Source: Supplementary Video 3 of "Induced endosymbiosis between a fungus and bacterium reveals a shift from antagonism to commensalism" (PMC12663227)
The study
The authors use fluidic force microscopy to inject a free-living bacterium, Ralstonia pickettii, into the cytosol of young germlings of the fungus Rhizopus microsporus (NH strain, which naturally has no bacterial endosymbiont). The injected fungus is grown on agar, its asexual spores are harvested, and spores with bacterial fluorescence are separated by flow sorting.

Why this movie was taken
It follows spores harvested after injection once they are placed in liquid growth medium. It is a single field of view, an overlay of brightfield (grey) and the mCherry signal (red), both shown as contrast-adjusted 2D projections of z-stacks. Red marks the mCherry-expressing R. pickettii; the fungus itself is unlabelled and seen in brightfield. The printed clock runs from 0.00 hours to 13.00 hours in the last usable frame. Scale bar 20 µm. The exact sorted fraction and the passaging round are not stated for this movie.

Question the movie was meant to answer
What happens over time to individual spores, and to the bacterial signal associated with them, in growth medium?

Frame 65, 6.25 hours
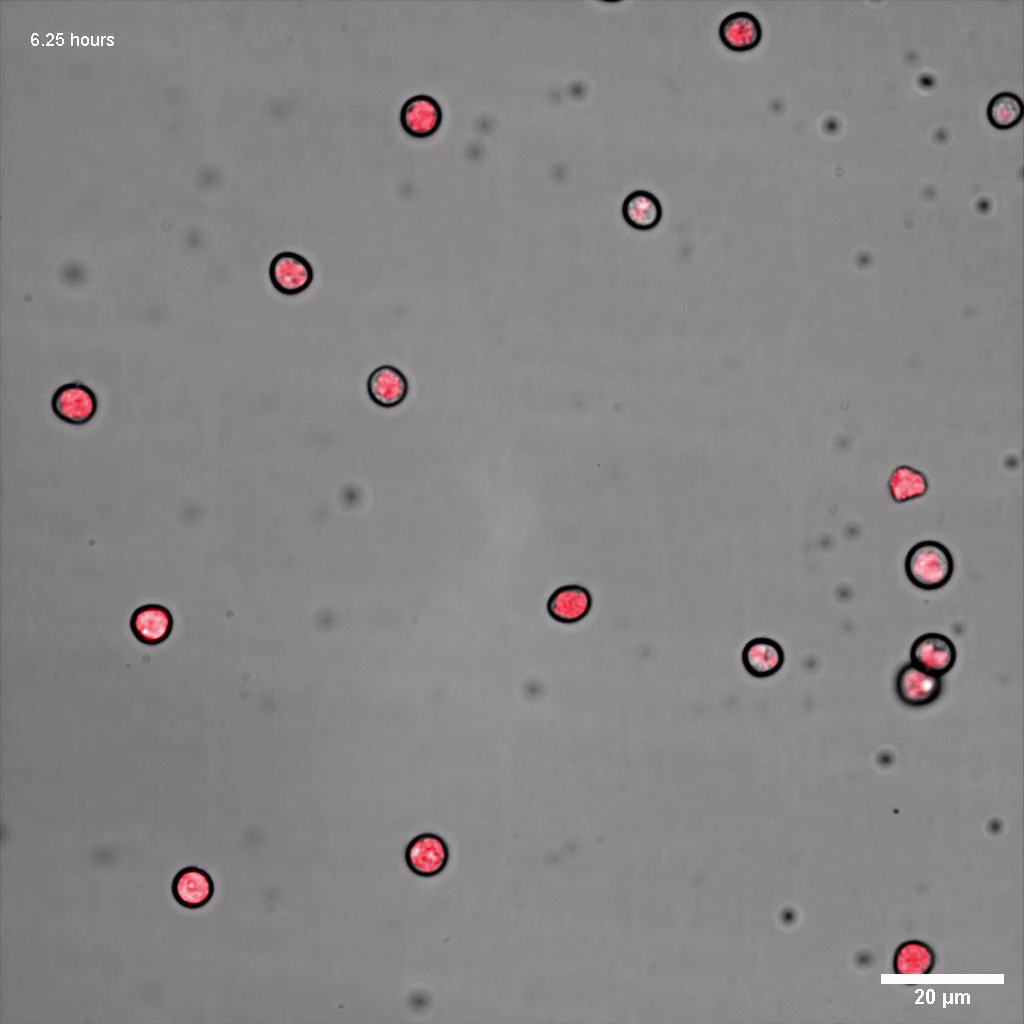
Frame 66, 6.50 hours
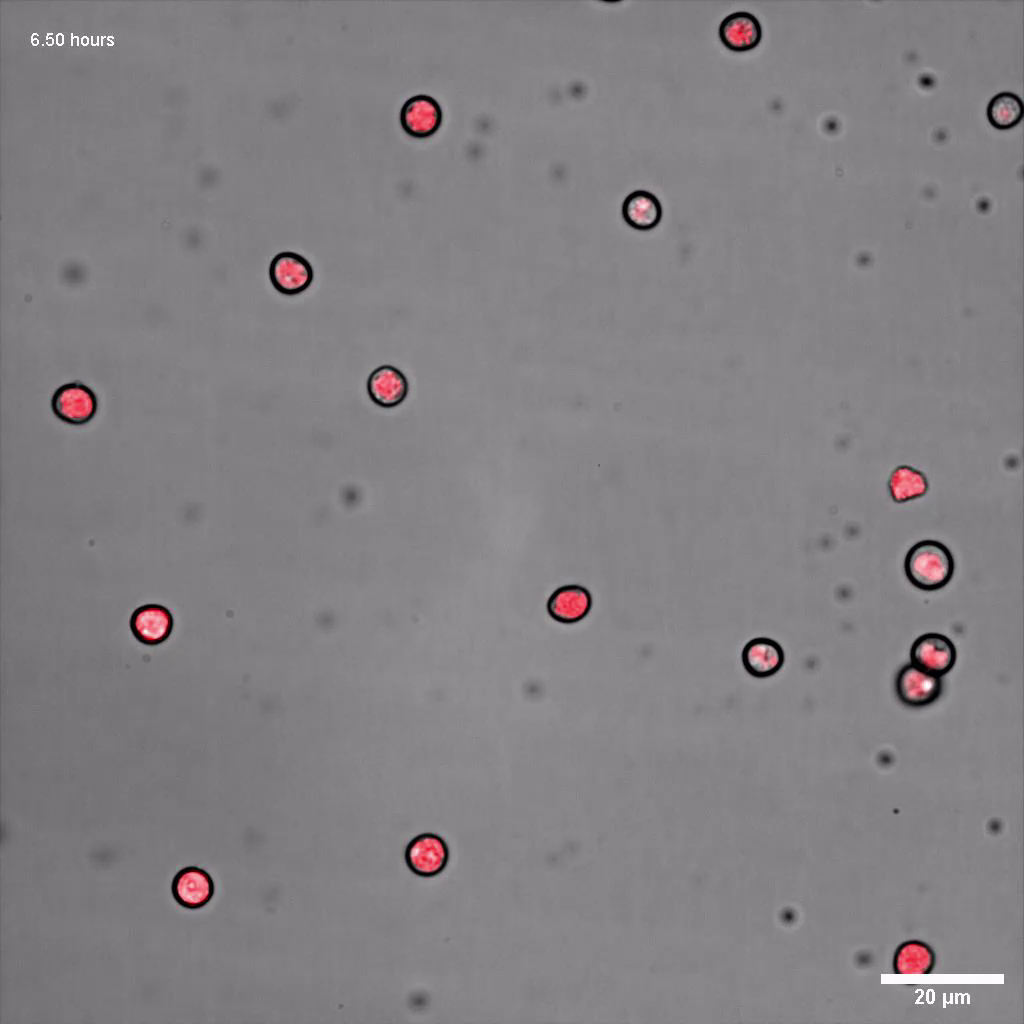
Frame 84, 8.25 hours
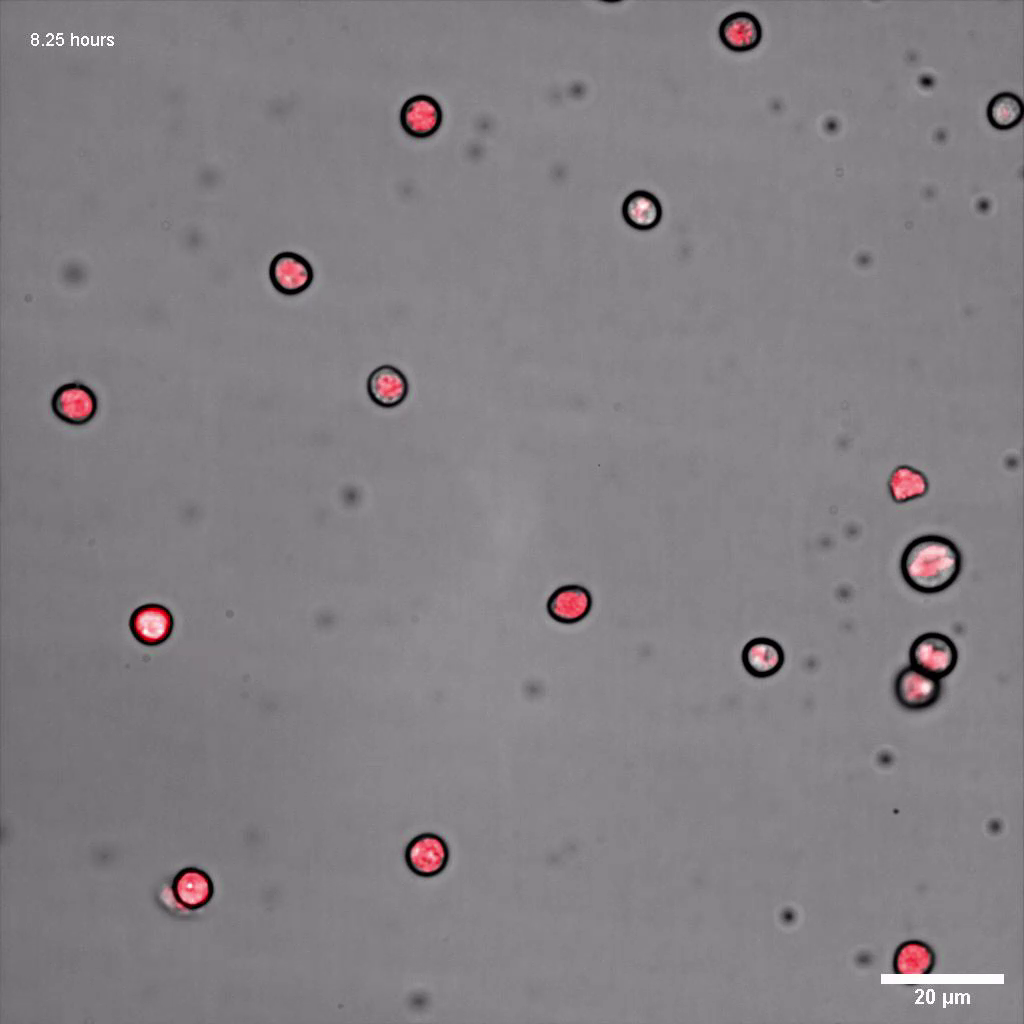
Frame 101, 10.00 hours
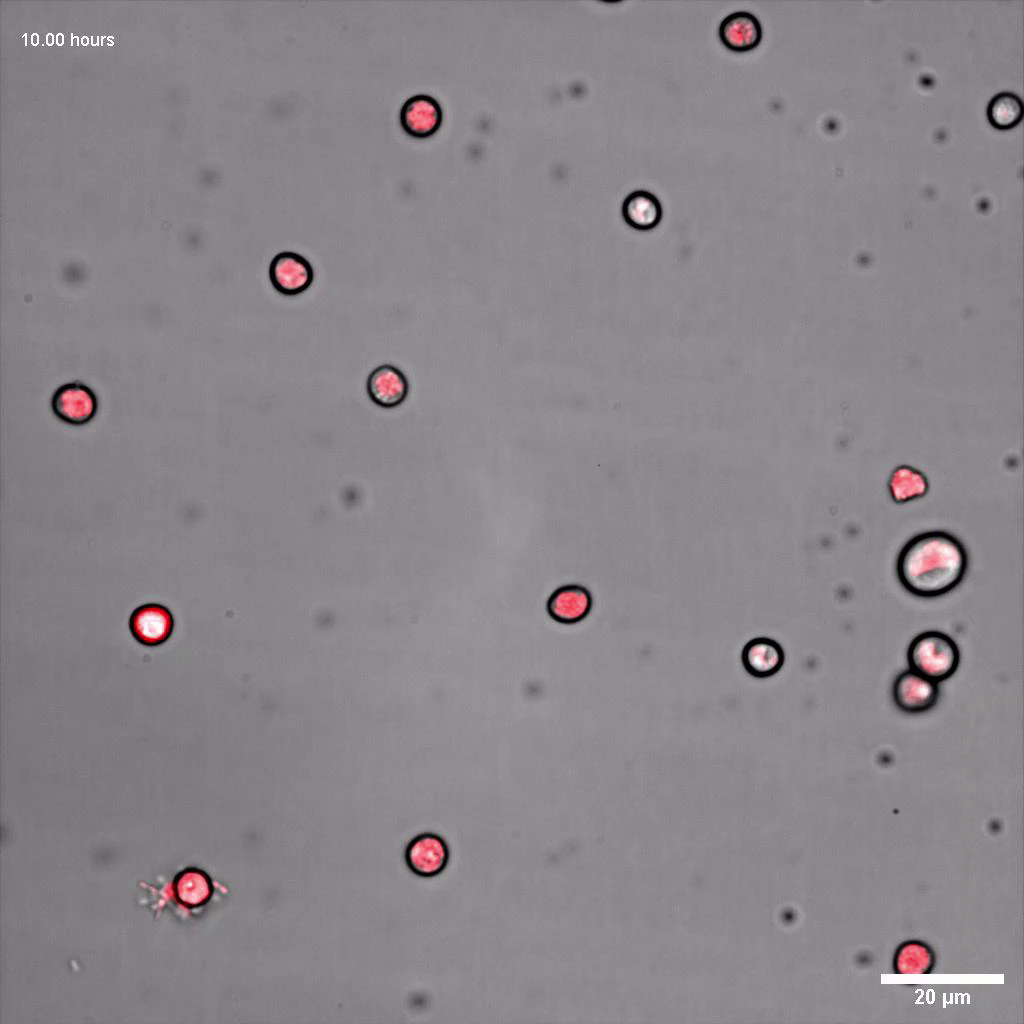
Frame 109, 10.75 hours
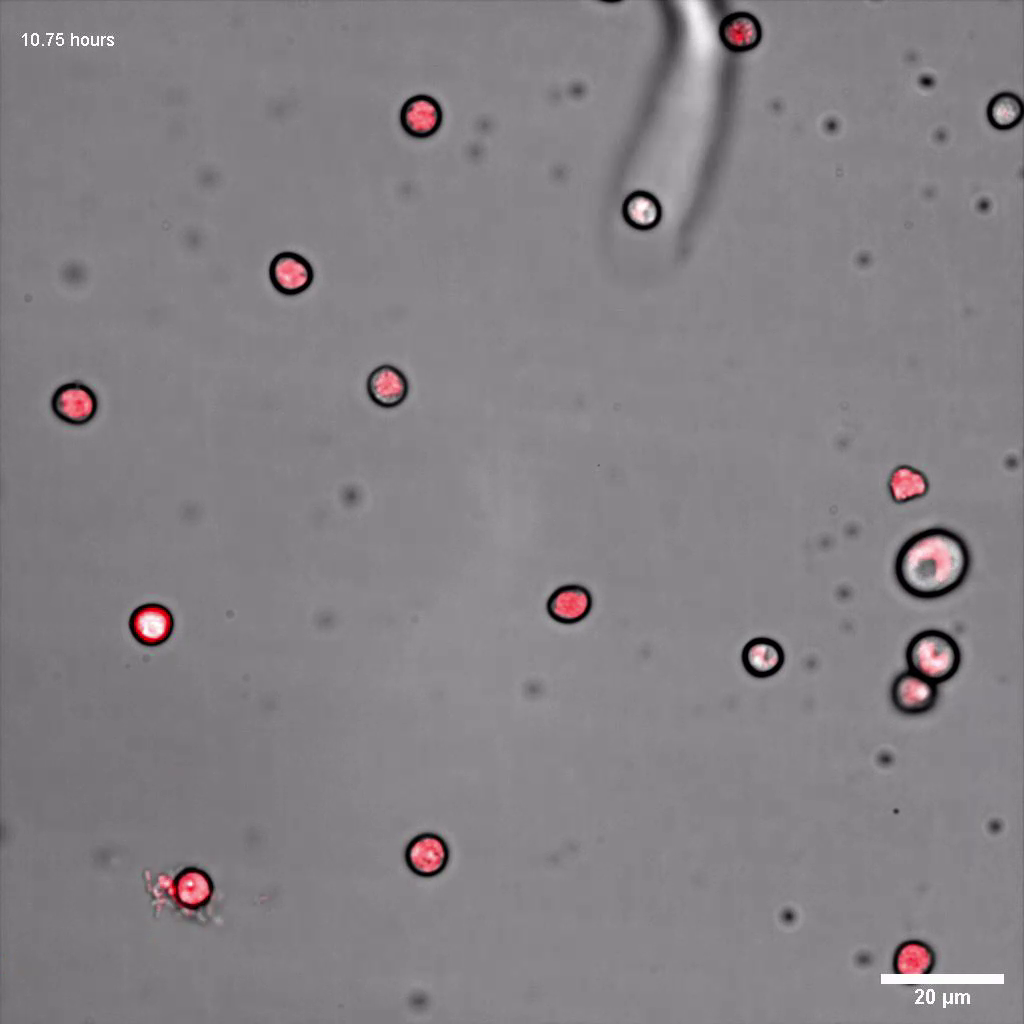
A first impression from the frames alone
Labelled rods emerge around a spore that neither swells, bursts nor empties. Frames: the spore's mCherry rises slightly first; a granular tuft appears on one side at 7.25 h, becomes labelled rods by about 9-10 h, and rods then spread and change position. The spore keeps its size and label throughout. Inference: bacteria multiplied inside and left through a small wall breach, with the spore acting as a lasting source. Surface bacteria that began growing late remain an alternative. Release from an ungerminated spore would mean the partnership can fail by escape before the fungus resumes growth.

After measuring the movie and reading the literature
Bacteria appear to leave one ungerminated fungal spore
In one of ten measured spores, a bacteria-filled spore that never sprouted suddenly gained a clump of material on one side within 15 minutes and later had loose fluorescent bacteria around it, while it stayed largely full itself.

The claim rests on one spore of ten measured, in one movie. The tests that would settle it, a 3D view of the wall, a surface-killing control and a viability marker, cannot be run on a projected overlay.

What is seen. A bacteria-filled spore sits for seven hours with a clean wall. Between 7.00 and 7.25 h a one-sided mass appears: brightfield-deviant area goes from 1.6 to 10.6 um2, and the opposite side does not change. Red in the mass follows, reaching 8-10 um2 by 8.5-9.25 h; separate labelled rods are later seen in the medium. Red stays near zero around the nine comparison spores.

In the same 15 minutes the outline steps inward by 0.11-0.16 um on three sides, while eight comparison spores move by at most 0.02 um. The interior red also shifts away from the tuft side, the ratio falling from 0.84 to 0.58. A breach explains both. Late growth of surface bacteria does not, and a doubling time of about 1.7 h is too slow for the jump.

What speaks against this. Mean interior red did not fall at the event (105 to 116), one arc-fitted diameter shows no contraction, the first material is mostly unlabelled, and no hole is resolved. A second densely loaded spore released nothing in 13 h. I put a breach of this spore at about 75%; its cause is untested.

Parts of the original statement fail. The spore had swollen from about 6.1 to 7.0 um, as neighbours did. A prior rise in mCherry is not shown, because the overlay clips and brightfield brightens. A lasting source is not shown: red around the spore is 640 px at 11 h and 111 px at 13 h. It does stay largely full and forms no germ tube.

Video 4 shows passaged spores germinating without visible free bacteria. Videos 1 and 2 do not show spores in medium.

The paper uses this movie only for germination and renewed growth inside the fungus. It reports that heavily loaded spores germinate poorly; I found no account of what becomes of them. The nearest known result is the same group's report that hyphal compartments full of E. coli occasionally burst. What is new is the setting: an inherited bacterium, an ungerminated spore, a partial opening. Wall staining with short-interval 3D imaging, and a count against bacterial load, would decide whether it matters.

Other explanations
1. Surface bacteria or debris that began growing late: about 12%. For: spores are harvested by scraping; the tuft is outside; interior red does not fall. Against: clean wall for 7 h in this projection, jump too fast for a 1.7 h doubling time, simultaneous outline and interior changes. No surface-killing test exists.
2. A clump or swimming bacteria arriving from elsewhere: about 8%. For: rods move freely later; between-frame arrival cannot be seen at 15 min. Against: no non-static red object in the left half-field before 9.25 h; a brightfield object did appear at (493,911) at 8.0 h, after the tuft. Interior change at the same moment is unexplained.
3. Aborted germination with wall rupture, bacteria escaping secondarily (sub-case of the breach): about 30%. For: the spore had swollen by about 0.9 um and one spore in the field germinates. Against: spores that do nothing swell as well.
4. Passive leak from a dying spore (sub-case of the breach): cannot be separated from active exit.
5. Imaging artefact: under 5%. Comparison spores are steady at that step, the 7.25 h frame is not a compression jump, and rods persist.
Items 3 and 4 overlap with the best explanation.

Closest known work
Nearest, opened by word search: PMC11560845, same laboratory and fungus. E. coli injected into hyphae is enclosed by septa; compartments fill, become inactive and 'occasionally burst open' (its Supplementary Videos 5 and 6). Same: a bacteria-filled Rhizopus cell opens. Different, and all that is left as new: an inherited R. pickettii load, an ungerminated spore, a one-sided event after which the spore stays largely full; seen once.
PMC12663227 (source, opened): load-dependent failure to germinate; I found no account of the fate of failed spores.
PMC8926845 (opened by word search): natural R. pickettii in R. microsporus; endosymbionts isolated by breaking the wall; no spontaneous release in the passages returned.
PMC4166002 (not opened; abstract opening only): M. rhizoxinica enters hyphae with chitinolytic enzymes, the opposite direction.
Searches 29, 32 and 37 gave no closer case.

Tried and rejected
A check and the early panel of a check: crops centred about 70 px too low, discarded (the late panel of a check does show rods). A check: wrong coordinates, discarded. Arc-fitted diameters disagree (-0.13 um in a check, -0.015 um) and depend on the arc; fixed-centre quadrant radii were preferred, with the disagreement reported as evidence against. Absolute mCherry trend rejected because of clipping and brightfield brightening. Automated rod counts include static objects at (91,542) and (270,910) and a spore edge at (387,382), so no exact count is claimed. Wall darkness saturates at zero and cannot show a gap. My first submission misquoted the interior red excess as 112 at 7.0 h; it is 105 at 7.0 h and 116 at 7.25 h.

